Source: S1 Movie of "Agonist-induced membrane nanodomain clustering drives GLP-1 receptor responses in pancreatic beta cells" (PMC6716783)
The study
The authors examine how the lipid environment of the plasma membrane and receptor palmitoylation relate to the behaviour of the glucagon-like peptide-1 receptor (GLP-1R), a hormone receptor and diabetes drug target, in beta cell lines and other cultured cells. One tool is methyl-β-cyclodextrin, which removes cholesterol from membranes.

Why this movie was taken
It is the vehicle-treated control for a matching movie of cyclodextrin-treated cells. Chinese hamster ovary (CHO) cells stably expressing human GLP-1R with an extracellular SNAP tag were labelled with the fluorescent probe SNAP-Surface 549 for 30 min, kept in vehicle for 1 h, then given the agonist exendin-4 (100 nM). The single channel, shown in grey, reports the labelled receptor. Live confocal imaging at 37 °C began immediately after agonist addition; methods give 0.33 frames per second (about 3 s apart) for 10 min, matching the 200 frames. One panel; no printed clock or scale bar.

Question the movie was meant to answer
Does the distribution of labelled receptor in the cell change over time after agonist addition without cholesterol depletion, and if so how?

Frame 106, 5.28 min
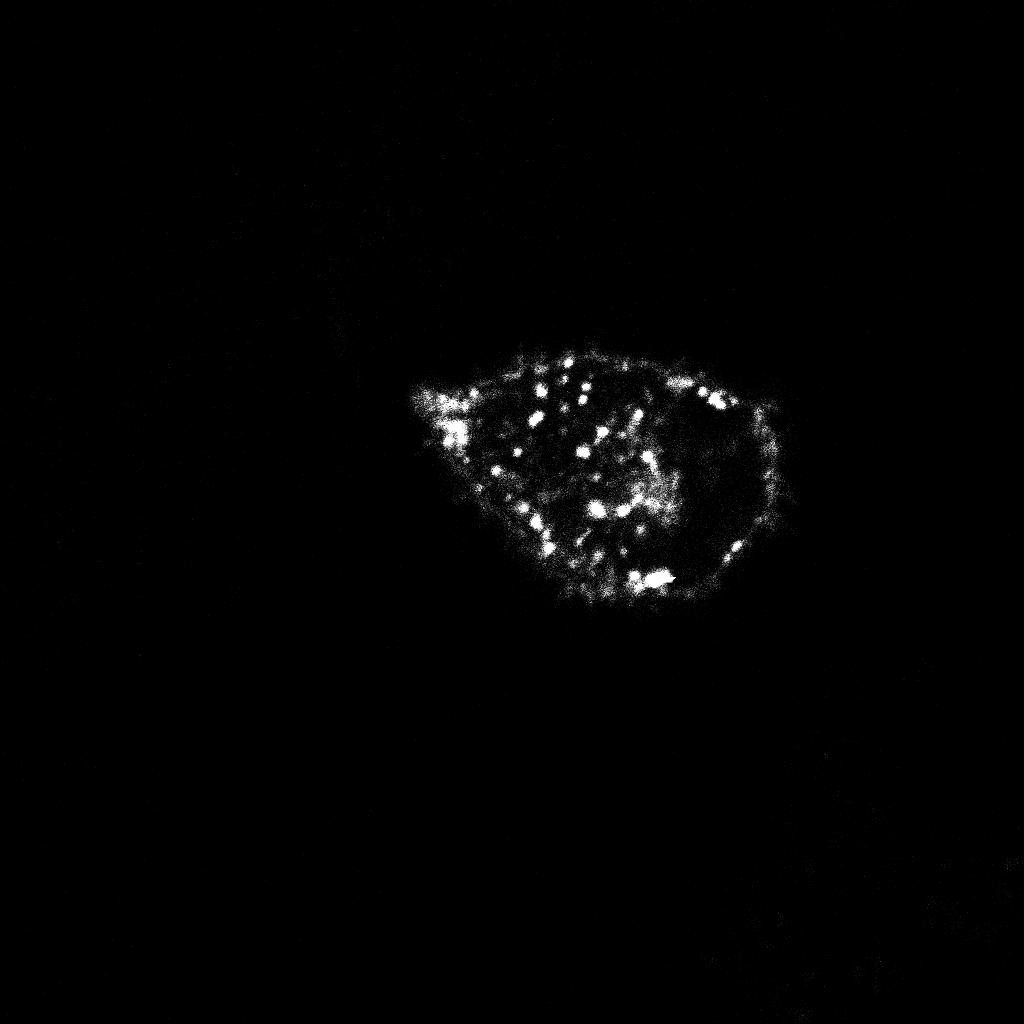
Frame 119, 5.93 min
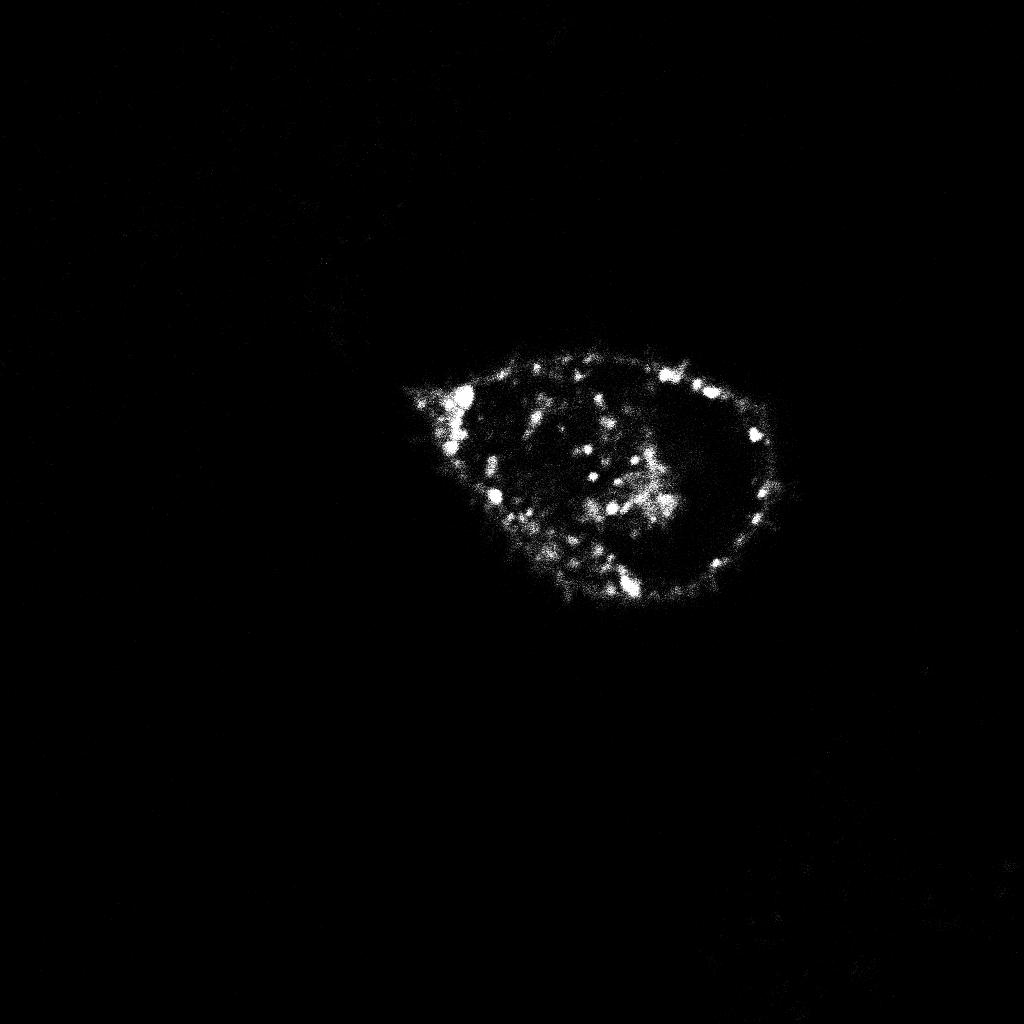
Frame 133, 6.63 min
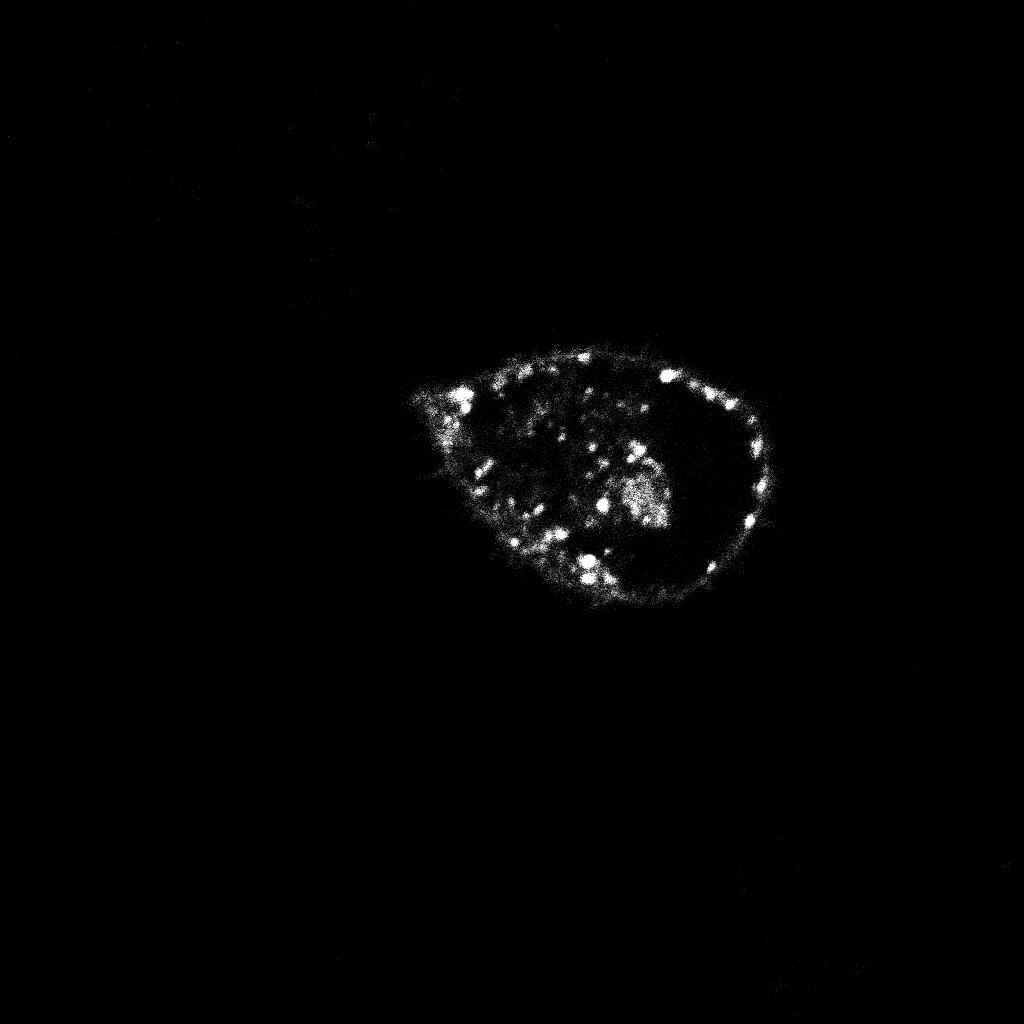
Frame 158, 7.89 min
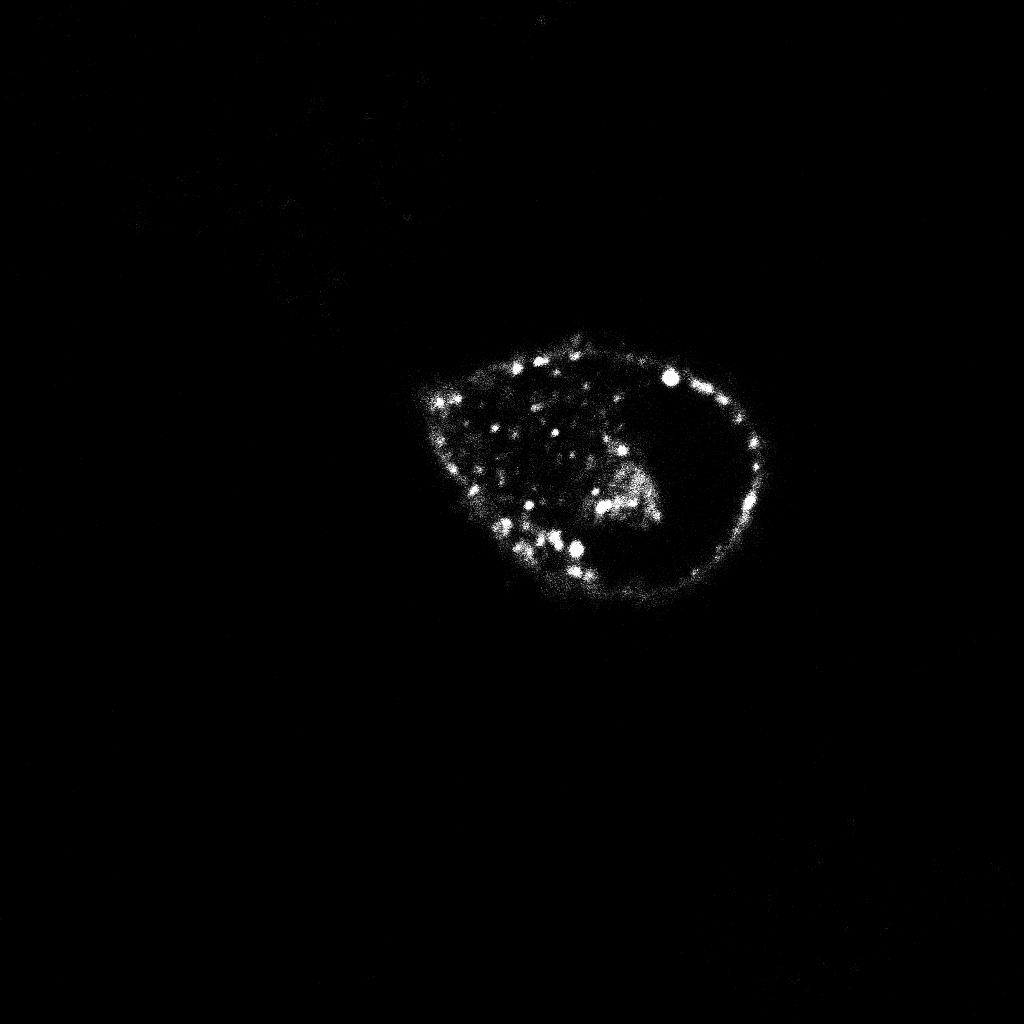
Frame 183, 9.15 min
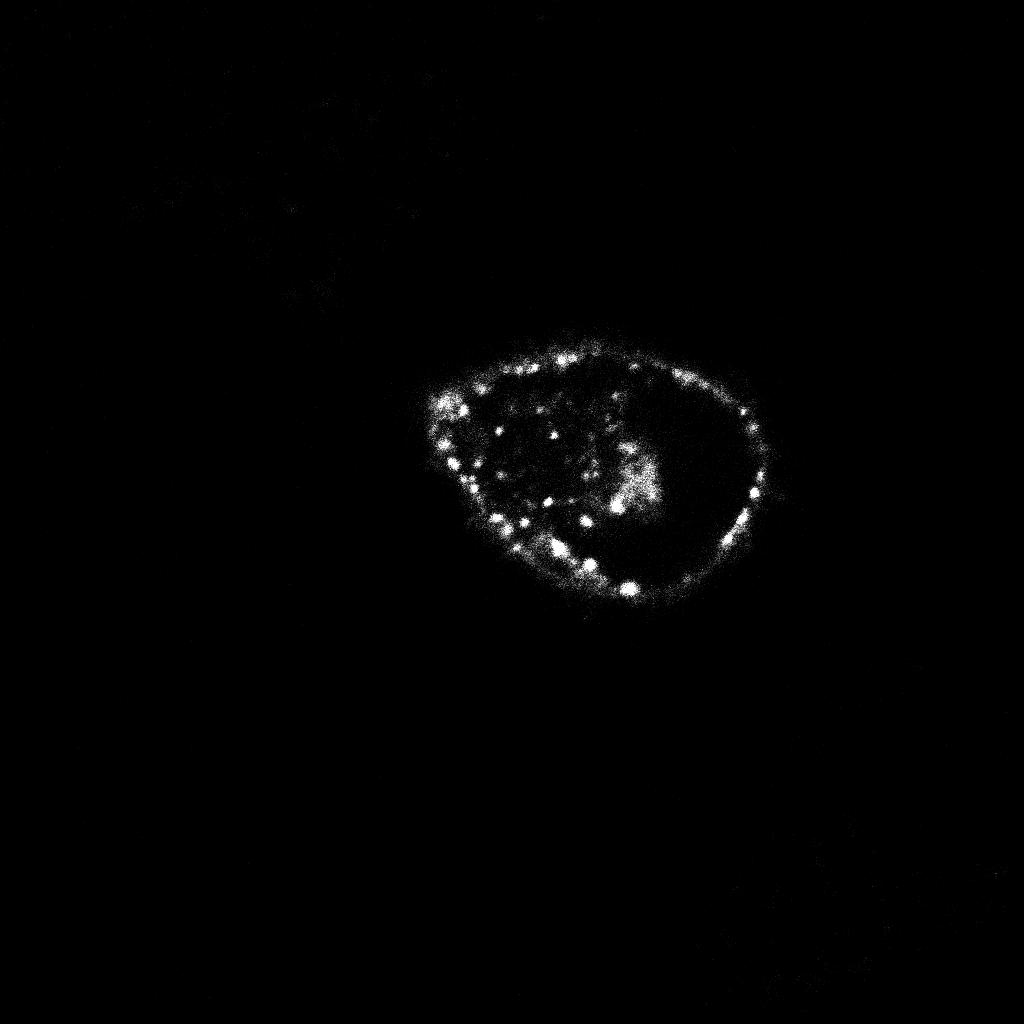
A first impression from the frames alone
One corner of the perinuclear receptor pool stays occupied by a bright endosome for about four minutes and lies on both an inward and an outward route. Seen: the probable inward run at about 5.0-5.2 min ends at this corner. A bright body is then at nearly the same place on the patch in most sampled frames (5.28, 6.28-6.63, 7.14, 7.89-8.24, 8.54-9.15 min), and the receptor-bearing strand of about 9.35-9.40 min leaves from there. The notes treat these as separate events. Inference: the patch may have a preferred exchange site, such as a sorting-endosome domain at a microtubule bundle, rather than exchanging endosomes around its whole rim. Successive different vesicles and one long-lived vesicle would look alike in sampled frames.

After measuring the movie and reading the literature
Vesicles take turns beside a receptor store
In the one cell filmed, at least three bright receptor-carrying bodies in turn occupied the lower corner of the receptor store beside the nucleus, but an upper corner was nearly as busy and comings and goings were too few to call the lower corner a special gate.

The claim that one corner of the receptor patch is a special exchange site failed its most direct tests. In frames 151-200, when the imaging plane was stable, one favoured sector was no more occupied than random rotation would give (p=0.12-0.32). An automatic count of bodies crossing the rim found 3 of 7 events at that corner at a low threshold and 1 of 2 at a higher one. Depth, microtubules, compartment markers and other cells could not be tested.

What remains is a clear description from one cell. After aligning frames on the patch, a strong body sat at its lower-left corner in 98% of frames 106-188, and at least a weaker one in all 83. The first reader could not tell one long-lived vesicle from several. Full-rate viewing shows at least three in turn. One body ran in over frames 102-104 and faded. A neighbour held the place at about 121-155; another brightened beside it from about frame 146 and took over. At 168-173 two bodies separated: one moved outward, one stayed. At about 187-191 a beaded strand linked the corner, the parked body and a cluster at the cell edge. Signal fell at the first two and rose at the third, which fits outward transfer but does not prove it.

The corner is not alone. The upper-left end held a strong body in 86% of frames, the side between in 18%, and the lower-right tip in 52%. Two favoured ends together beat random rotation (p at most 0.002 over the full period, 0.006-0.032 in the stable plane). That test was chosen after seeing the data, used 7-23 tracks and treated the patch as round. A single hotspot over the full period was weak (p=0.014-0.067).

I favour ordinary endosome traffic channelled by cell shape, since both ends lie where the patch meets the nucleus. This is inference. Against it, shape was not varied and the lower-right tip is less used. Focus or shape changes until about frame 150 make the earlier replacements uncertain.

None of three other movies had a patch that could be mapped this way. The source paper's text passages and Figs 1, 2, 3 and 5 do not mention the site; S2J and S2K, from the CHO experiments, could not be seen. The nearest paper opened, PMC10511057, shows recycling endosomes approaching, touching and leaving early endosomes. What is left as new is a modest example on a GLP-1 receptor patch in one cell.

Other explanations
1) A special exchange domain at the lower corner. Against, first: in the stable plane one hotspot is no better than chance (p=0.12-0.32 over windows and arcs), over the full period it is weak (p=0.014-0.067), and the automatic crossing count does not separate the corner clearly (3 of 7, or 1 of 2). For: successive occupants, one arrival and one departure, a pair there at frame 1. About 0.12.
2) Change of focus or cell shape bringing other depths into view. For: in-plane cell area falls from 66k to 50k px and segmented nuclear area rises from 8.5k to 32k px over frames 91-151 (the nuclear segmentation failed at several sampled frames), so replacements before about 150 are ambiguous. Against: area is about stable at 151-200, when the departure and strand occur. About 0.2 as main cause of the early replacements.
3) One long-lived endosome: against, two bodies visible side by side and one leaves. Below 0.05.
4) Noise or repeated frames: against, bodies persist over many frames and no duplicates (minimum frame difference 1.48). Below 0.01.
Rivals 1 and 2 are not mutually exclusive with the geometry account.

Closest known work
Nearest: PMC10511057 (opened, passages): recycling endosomes approach, touch and leave early endosomes in live HEK293 cells, with a perinuclear pool. Same: approach, contact, retreat. Differs: contact on single endosomes, not on a corner of the pool.
PMC9359993 (opened, passages): Rab5 and Rab11 vesicles dock at sorting compartments and leave, with residence times in 4-s steps in HeLa. Same: repeated docking. Differs: markers, no fixed rim site.
PMC3167862 (opened, passages): Rab5 endosomes alternate fast dynein-driven inward runs with pauses; fits the arrival and dwell.
PMC11853475 (opened, passages): recycling compartment around the centrosome, ringed by a layer with sorting endosomes; fits bodies beside the patch.
PMC7664906 (opened, passages): GLP-1R in endosomes and recycling tubules by electron microscopy after 1 h; no dynamics.
PMC7921015 (opened, passages): GLP-1R reaches Rab5, Rab7 and Rab11 compartments; no rim site.
Left as new: only the descriptive case of turnover at two ends of a GLP-1R patch, in one cell.

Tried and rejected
The single-hotspot test failed in the stable plane. A first rim profile let persistent bodies define the rim, so it was replaced by a mask that excludes them. A small-scale spot detector fragmented the large saturated bodies. The strand kymograph shows the outward shift and the link to the edge but not flow direction. The whole-cell dwell map used unaligned frames, which disfavours the drifting patch, so it shows only that dwelling occurs elsewhere. The crossing tracker has few events, depends on threshold and misses the fast arrival. Could not be run: vertical stack, Rab and microtubule markers, replicate cells, tests of fusion.

